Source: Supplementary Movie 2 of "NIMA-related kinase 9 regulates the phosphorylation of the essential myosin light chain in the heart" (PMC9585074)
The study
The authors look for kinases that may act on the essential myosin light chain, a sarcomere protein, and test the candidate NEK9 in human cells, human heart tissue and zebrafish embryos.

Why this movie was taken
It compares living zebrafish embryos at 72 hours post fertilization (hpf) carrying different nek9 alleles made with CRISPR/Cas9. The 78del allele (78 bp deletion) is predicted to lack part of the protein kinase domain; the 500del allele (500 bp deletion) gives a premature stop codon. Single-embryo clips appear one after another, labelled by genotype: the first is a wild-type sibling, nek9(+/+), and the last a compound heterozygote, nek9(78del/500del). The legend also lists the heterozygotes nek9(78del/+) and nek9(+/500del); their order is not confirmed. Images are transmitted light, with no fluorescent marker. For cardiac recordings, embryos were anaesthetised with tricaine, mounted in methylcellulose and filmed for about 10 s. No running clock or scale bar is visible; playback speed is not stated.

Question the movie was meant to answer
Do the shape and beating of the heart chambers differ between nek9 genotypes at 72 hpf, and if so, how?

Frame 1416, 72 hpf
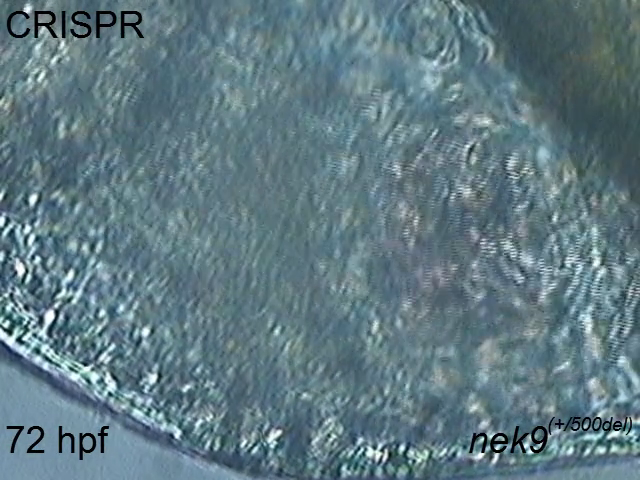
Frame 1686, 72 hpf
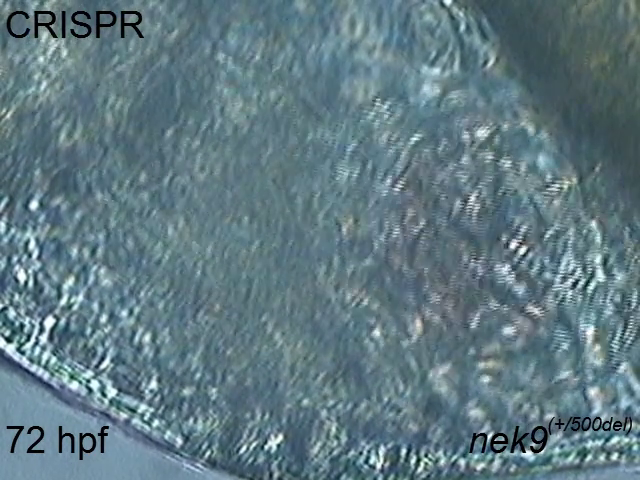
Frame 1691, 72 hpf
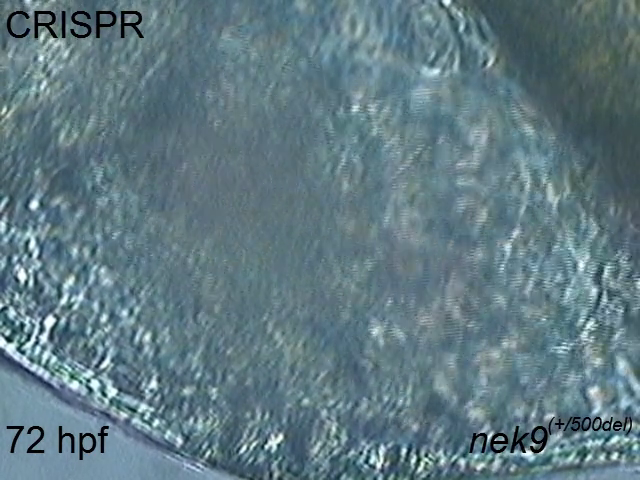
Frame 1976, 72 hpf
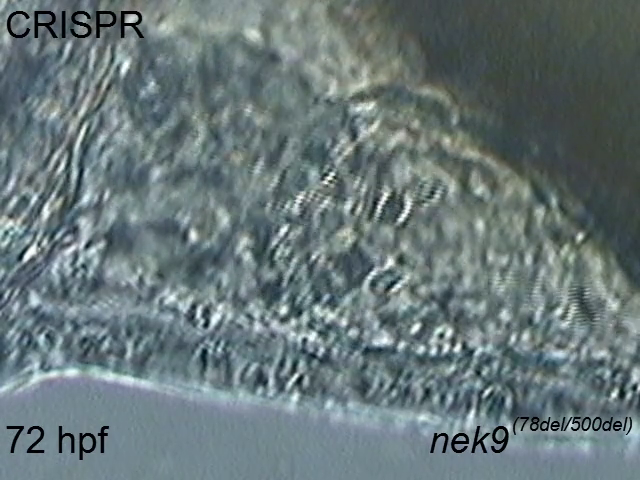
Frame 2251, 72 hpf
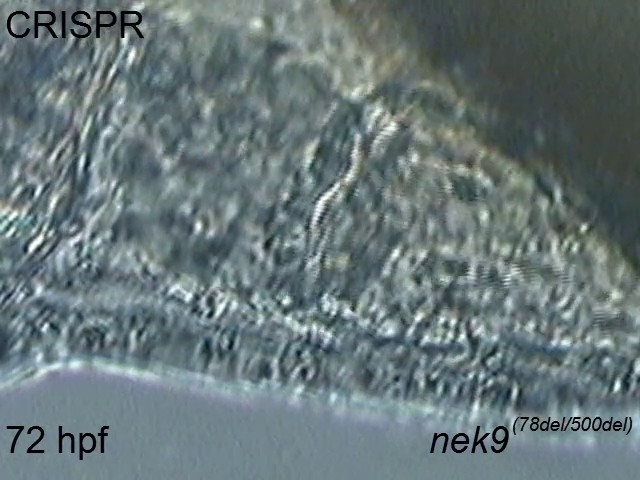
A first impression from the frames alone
Single blood-cell-like bodies in the compound heterozygote's atrium instead of dense blood. Seen: a few separate oval bodies lie in an otherwise pale chamber (for example frames 1736, 1865, 1929, 1976, 2186), whereas both heterozygotes show a densely tinted atrium that clears with each beat. Established: red cells are numerous by 72 hpf, and NEK9 acts in mitotic spindle assembly. Inference: red cells may be few because progenitors divide poorly, or they may be pooled elsewhere because output is low. These are different NEK9 roles, and only the second is a direct cardiac effect. The weak tint in the wild type means that sparse cells, not lost tint, carry the argument. Focal plane and a single embryo are the main caveats.

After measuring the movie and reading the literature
Pale, sparsely filled heart in a nek9-mutant fish
In the one filmed zebrafish embryo with two damaged nek9 copies, a few separate blood-cell-like bodies drift through a pale atrium that lacks the red flush seen in two single-copy carriers, but the wild-type clip shows no flush either and weak flow explains the pale heart at least as well as a shortage of blood cells.

What fails first: the claim that this atrium holds fewer cells than normal could not be counted. A blob detector that finds the bodies in the compound heterozygote finds no more in the heterozygotes, whose blood is crowded or out of focus. The wild-type sibling, focused on surface cells, is as untinted as the compound (6.1 against 5.6). No cause can be tested: yolk and tail are out of view and blood was never counted.

What holds: in the one nek9(78del/500del) embryo, separate oval bodies move through a pale chamber, outlined as atrium in the paper. Away from the beating boundary at least one is detected in 14 of 17 beats, 11 of 17 under a stricter size limit, against none in 15 of 17 frames of still tissue. They change place every beat, so valves do not explain them all. Their red colour was not shown; that they are blood cells is inferred. The embryo also lacks the red swing seen in both heterozygote clips (5.6 against 13.2 and 11.9), although its heart beats. Pale with sparse visible cells is therefore supported against two heterozygotes only.

Related pale hearts occur in one nek9 morphant and one laz heterozygote given low-dose nek9 morpholino; MO-ctrl, rescue, laz/+ and LD ILK clips are red. The laz homozygote, an essential-light-chain mutant, is pale too. A contractile lesion can thus give this look without any role of NEK9 in blood, so low output is the leading reading (about 60%, inference).

Evidence against it: published shortening is alike in heterozygotes and compounds (Fig. 4F) while blood in these clips differs, and failing heg1 or arrested tnnt2a hearts hold stacked blood instead of emptying. Embryos losing erythrocytes to beta-lapachone combine weak shortening with few circulating cells. A red-cell deficit or general sickness remains possible (about 20%); the authors invoke the cell cycle for the early death of homozygotes, and nek9 signal is not confined to the heart. Focus or position could also be the main cause (about 15%).

The source already states 'reduced blood flow' with this movie as evidence; no cell count was found in the text passages, figures or supplementary pages opened. What is left as new is small: single bodies visible in one pale atrium, and an open question. Haemoglobin staining of genotyped siblings, yolk and tail included, would answer it.

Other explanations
1. Too few red cells, or a generally sick embryo, from poor progenitor division or cell death (about 20%). For: similar group shortening but different blood; the authors cite cell-cycle control for early death of homozygotes, none of which are found at 72 hpf; nek9 signal looks broad, not heart-only, in Supplementary Fig. 3. Against: no blood count; laz/laz shows a blood defect is not needed; the mRNA rescue was global and cannot separate the two.
2. Focal plane, optics or embryo position (about 15%). For: wild type as untinted as the compound (6.1 against 5.6), focused on superficial cells; blob counts do not separate genotypes. Against: bodies are sharp in a clear lumen, and out-of-focus blood in +/500del still gave a strong red swing.
3. Bodies are mainly valve, cushion or wall edges (about 5%). For: many detections lie near the boundary at x 380-420. Against: at x>440 bodies appear in 14 of 17 beats, in changing places.
Pooling on yolk or tail would fit the leading explanation but is out of view.

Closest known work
Nearest: PMC9585074 (source, opened): same embryos, reduced flow stated; left over is only that single bodies are visible in one pale atrium.
PMC3197495 (passages opened): beta-lapachone embryos show poor looping, reduced shortening and 'circulation with a few or no erythrocytes'; same picture, but from a chemical killing erythrocytes and endocardium.
PMC7696531 (passages opened): heg1 heart failure, slow flow, red cells accumulate in heart and tail vein; opposite look in the heart.
PMC6918781 (passages opened): tnnt2a mutants, arrested hearts with stacked blood cells; opposite look.
PMC509301 (opening seen only): moonshine red-cell aplasia, a true blood defect.
PMC10964716 (keyword check): mitotic regulator mastl, no blood passage.
Searches for NEK9 in zebrafish or blood returned no NEK9 blood phenotype; that is a limited search.

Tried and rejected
Blob count as a comparison between genotypes: failed, it finds no more large blobs in the visibly blood-filled heterozygotes than in the compound. In Movie 1 at the same threshold it finds almost nothing in any clip because contrast is lower; at a lower threshold control and rescue exceed the morphant (area 0.034, 0.032, 0.006), which fits the pale morphant but partly reflects wall motion. Tint against wild type: no difference. Beat-matched residual map: dominated by skin and wall motion in wild type. Mean redness in Movie 3: medians differ little (-8.1 laz/laz, -6.8 laz/+, -9.4 LD NEK9, -6.8 LD ILK). Tint in absolute units across movies: avoided. Not possible: shortening or output of the filmed embryos was not measured here.

